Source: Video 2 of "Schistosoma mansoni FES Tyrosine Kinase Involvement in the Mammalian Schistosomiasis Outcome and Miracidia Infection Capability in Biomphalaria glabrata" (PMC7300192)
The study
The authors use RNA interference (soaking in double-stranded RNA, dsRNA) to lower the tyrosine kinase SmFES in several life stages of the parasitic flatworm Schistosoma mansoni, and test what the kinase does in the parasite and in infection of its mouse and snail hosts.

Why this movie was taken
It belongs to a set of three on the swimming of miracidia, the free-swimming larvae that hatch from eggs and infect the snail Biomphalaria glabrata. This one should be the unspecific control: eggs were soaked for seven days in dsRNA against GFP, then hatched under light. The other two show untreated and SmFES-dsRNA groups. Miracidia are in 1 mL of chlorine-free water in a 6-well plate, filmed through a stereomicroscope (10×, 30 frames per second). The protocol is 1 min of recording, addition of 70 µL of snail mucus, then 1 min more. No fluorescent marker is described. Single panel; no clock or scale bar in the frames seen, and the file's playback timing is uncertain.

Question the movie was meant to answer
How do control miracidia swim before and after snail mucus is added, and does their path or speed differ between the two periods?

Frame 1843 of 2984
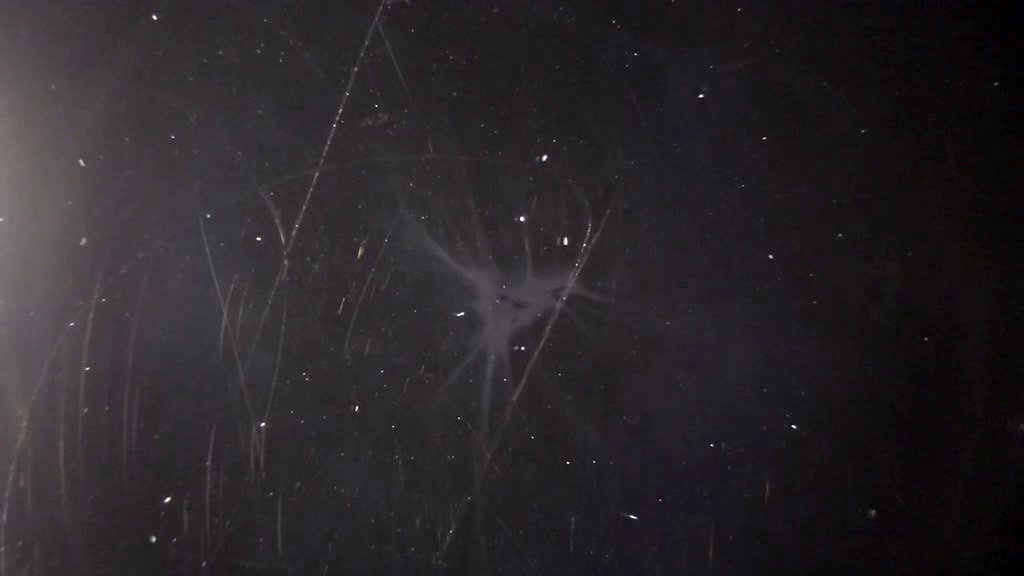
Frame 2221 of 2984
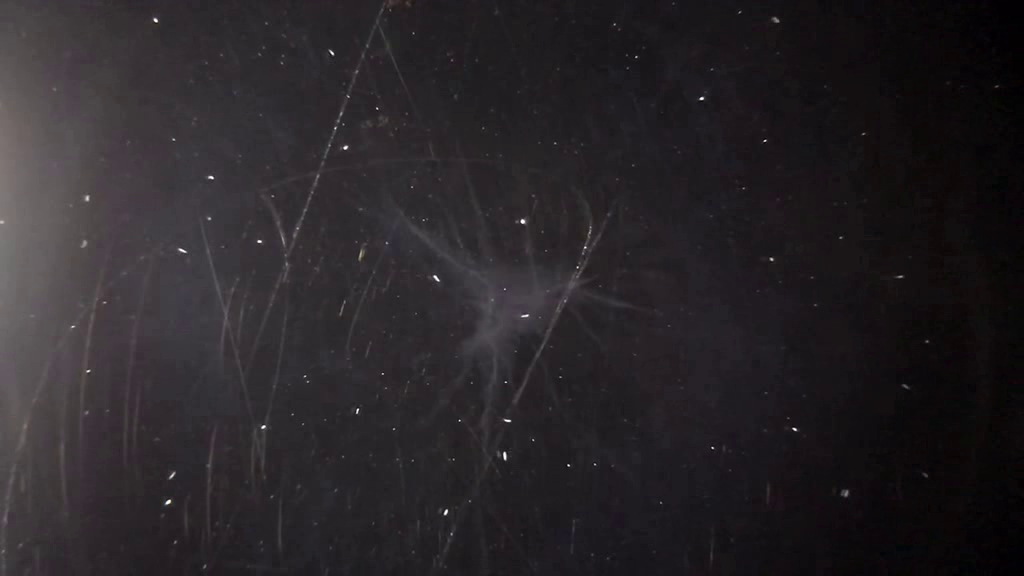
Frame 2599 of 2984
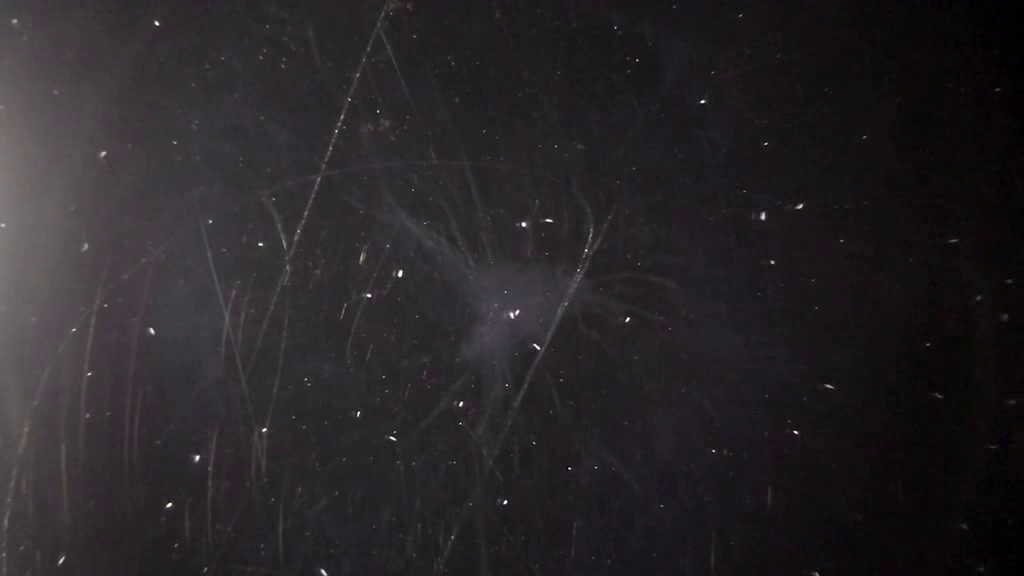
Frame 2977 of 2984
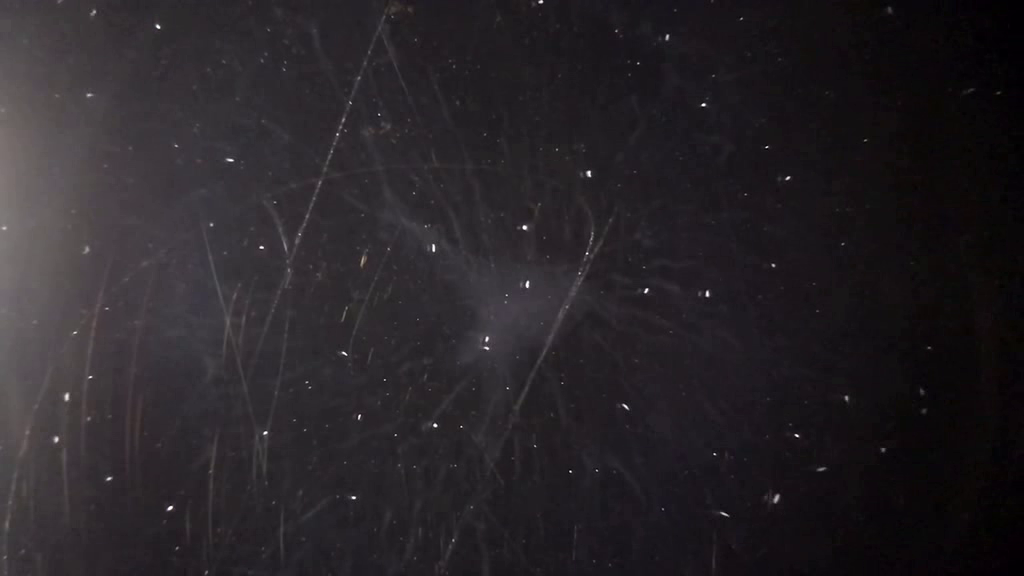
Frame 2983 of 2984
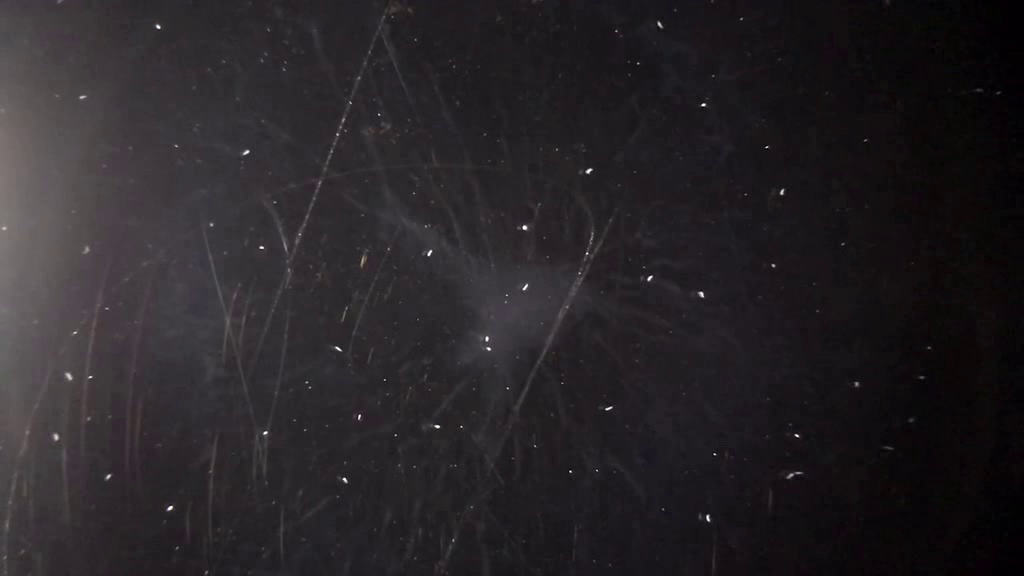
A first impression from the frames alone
Swimmer number more than doubles late, which uniform slowing and turning cannot explain alone. The notes attribute the gathering to slower, more winding swimming. Slowing raises local density only if it is stronger here than in the rest of the well; if all larvae slowed equally, the density would stay even. The rise is also late: sheets up to about 2131 look sparse, and the crowding builds from roughly 2300 to 2900, long after the behaviour changed by about 1700. Either the cue zone covers only part of the well and traps larvae arriving from outside, or larvae have moved into the focal layer, or resting or newly hatched larvae have joined. Blurred swimmers show that some larvae are outside the focal plane, so depth could matter.

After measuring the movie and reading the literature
Larvae entering the mucus area leave less often
Roughly 20 seconds after snail mucus is added (at the stated 30 frames per second), the number of swimming parasite larvae in view begins to climb to about three times its earlier level, because more larvae cross into the picture than leave it, as published work on snail cues would lead one to expect.

The tests that would settle the cause are missing: no plain-water drop, no mucus-free run, no view of the whole well, and one film per group. What follows separates what is seen from what is inferred.

Schistosome miracidia swim nearly straight until they meet snail chemicals, when they slow and turn. The reader noticed the field becoming crowded late in this film and asked whether slowing alone could do it.

The crowding is real. The view drifts 29 px and 12-14 passive objects drift through before mucus, so plain counts mislead. Setting these aside, active swimmers average 7.9 before mucus, 8.5 at frames 1650-2100 and 23.8 after 2600; every late frame holds more than the pre-mucus maximum. Counting the drifters as well would reduce the rise to about 30%. It starts near 2000-2150 and spreads over the field.

Where do they come from? Before mucus, edge traffic balances (63 in, 61 out). After 1650 it does not (48 in, 31 out), with a smaller interior excess (14 against 9); the sign holds at all three detection thresholds. A less strict tracking gave up to +11 in the interior against +14 at the edges, so arrival from other depths cannot be ruled out as a minor source. Blurred swimmers did not decline.

Larvae also leave less: edge exits per swimmer fall late in 3 of 3 films, while speed drops and sharp turns rise. Not everything fits. Entry rate halves at first in the main film and falls in both others; in the knockdown film exits per swimmer did not fall early. Without joining broken tracks, the main film's exits only halve, no more than speed does, and residence looks shorter, not longer. The turn bias away from the remnant is weak.

The reader was right that uniform slowing is not enough. Retention in a cue zone covering part of the well is the best explanation, at about 65%; re-entry of larvae displaced by the drop is the strongest rival. Both other films rise late, but only the main one more than doubles over its pre-mucus level.

The paper reports attraction and slowing but, in the text read and Fig. 8, no count over time. Accumulation by turning in a cue gradient, more entries and longer stay are published. The labelled knockdown film appears to respond too, which differs from the paper's pooled result, but one film cannot decide that. The finding is sound and ordinary.

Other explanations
1) Uniform slowing only: does not alter an even density and gives no net edge inflow; the ledger speaks against it; 5%. Local slowing without turning predicts about 7.5 x 4.6/2.0 = 17 swimmers against about 24 seen (inference), so it could explain much but not all. 
2) Refilling after the drop and its flow displaced larvae: clear part of the knockdown movie (30 to 13.5 to 36.8). In the main movie active swimmers were not below the pre-mucus level at 1650-2100 (8.5 vs 7.9) and then overshot it; but larvae pushed out of the field and crowded outside could re-enter, and only a plain-water drop would exclude that; 15% as main cause. 
3) Arrival from other depths, waking of resting larvae, or hatching: interior net +5 to +6 with joined tracks (5 of 14 interior starts, 1 of 9 interior ends, lie in the dark right quarter), up to +11 with a 45 px band unjoined. A minor share cannot be excluded; 10% as main cause. The vanished drifters drift mostly together and are smaller (median area 38 vs 68 px), so most look inert, though a few could be resting larvae. 
4) Detection artefact of slower larvae: swimmers are already bright before mucus, and thresholds 15-40 agree on the rise; 5%.

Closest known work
Nearest: PMC12704881 (opened, passages read). S. mansoni miracidia accumulate at the border of a snail-cue gradient by more turning on leaving the cue, not in uniform cue. Same kind of retention; differs in conditioned water, a whole arena and a stabilised gradient. 
PMC6744689 (opened, passages): number entering the field and duration of stay in the minute before and after snail water; both rise significantly with water from susceptible snails. Same readouts. 
PMC6358113 (opened, passages): raw mucus changes speed and turning and larvae localise to the application area; number in view and aggregation rate used as group measures; a nonspecific addition did not raise aggregation. 
PMC9114394 (opened, passages): snail peptides lengthen stay in the field. PMC7369018 (opened, passages): bird schistosome choice chamber, less close. 
Left as new: only a per-frame count and an edge ledger for these three films, and the apparent response in the labelled knockdown film.

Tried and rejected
Raw-frame counts: drift turned specks into detections. Counts of all stabilised objects: an apparent dip from 20 to 9 that is mostly loss of passive drifters in the main movie. Blurred-to-sharp shift: not found. Attraction straight to the remnant as the main pattern: most late swimmers are over 130 px away. 'Entries stay at the pre-mucus rate': dropped after joining tracks; true only late and only in the main movie. Supplement figures: not viewable. Limits: every 5th (main) or 6th frame analysed; tracks break at tight turns; joining (70 px, 60 frames) acts more on slow, winding post-mucus tracks and so may exaggerate the fall in exits; dark right side; the first detection call returned nothing.

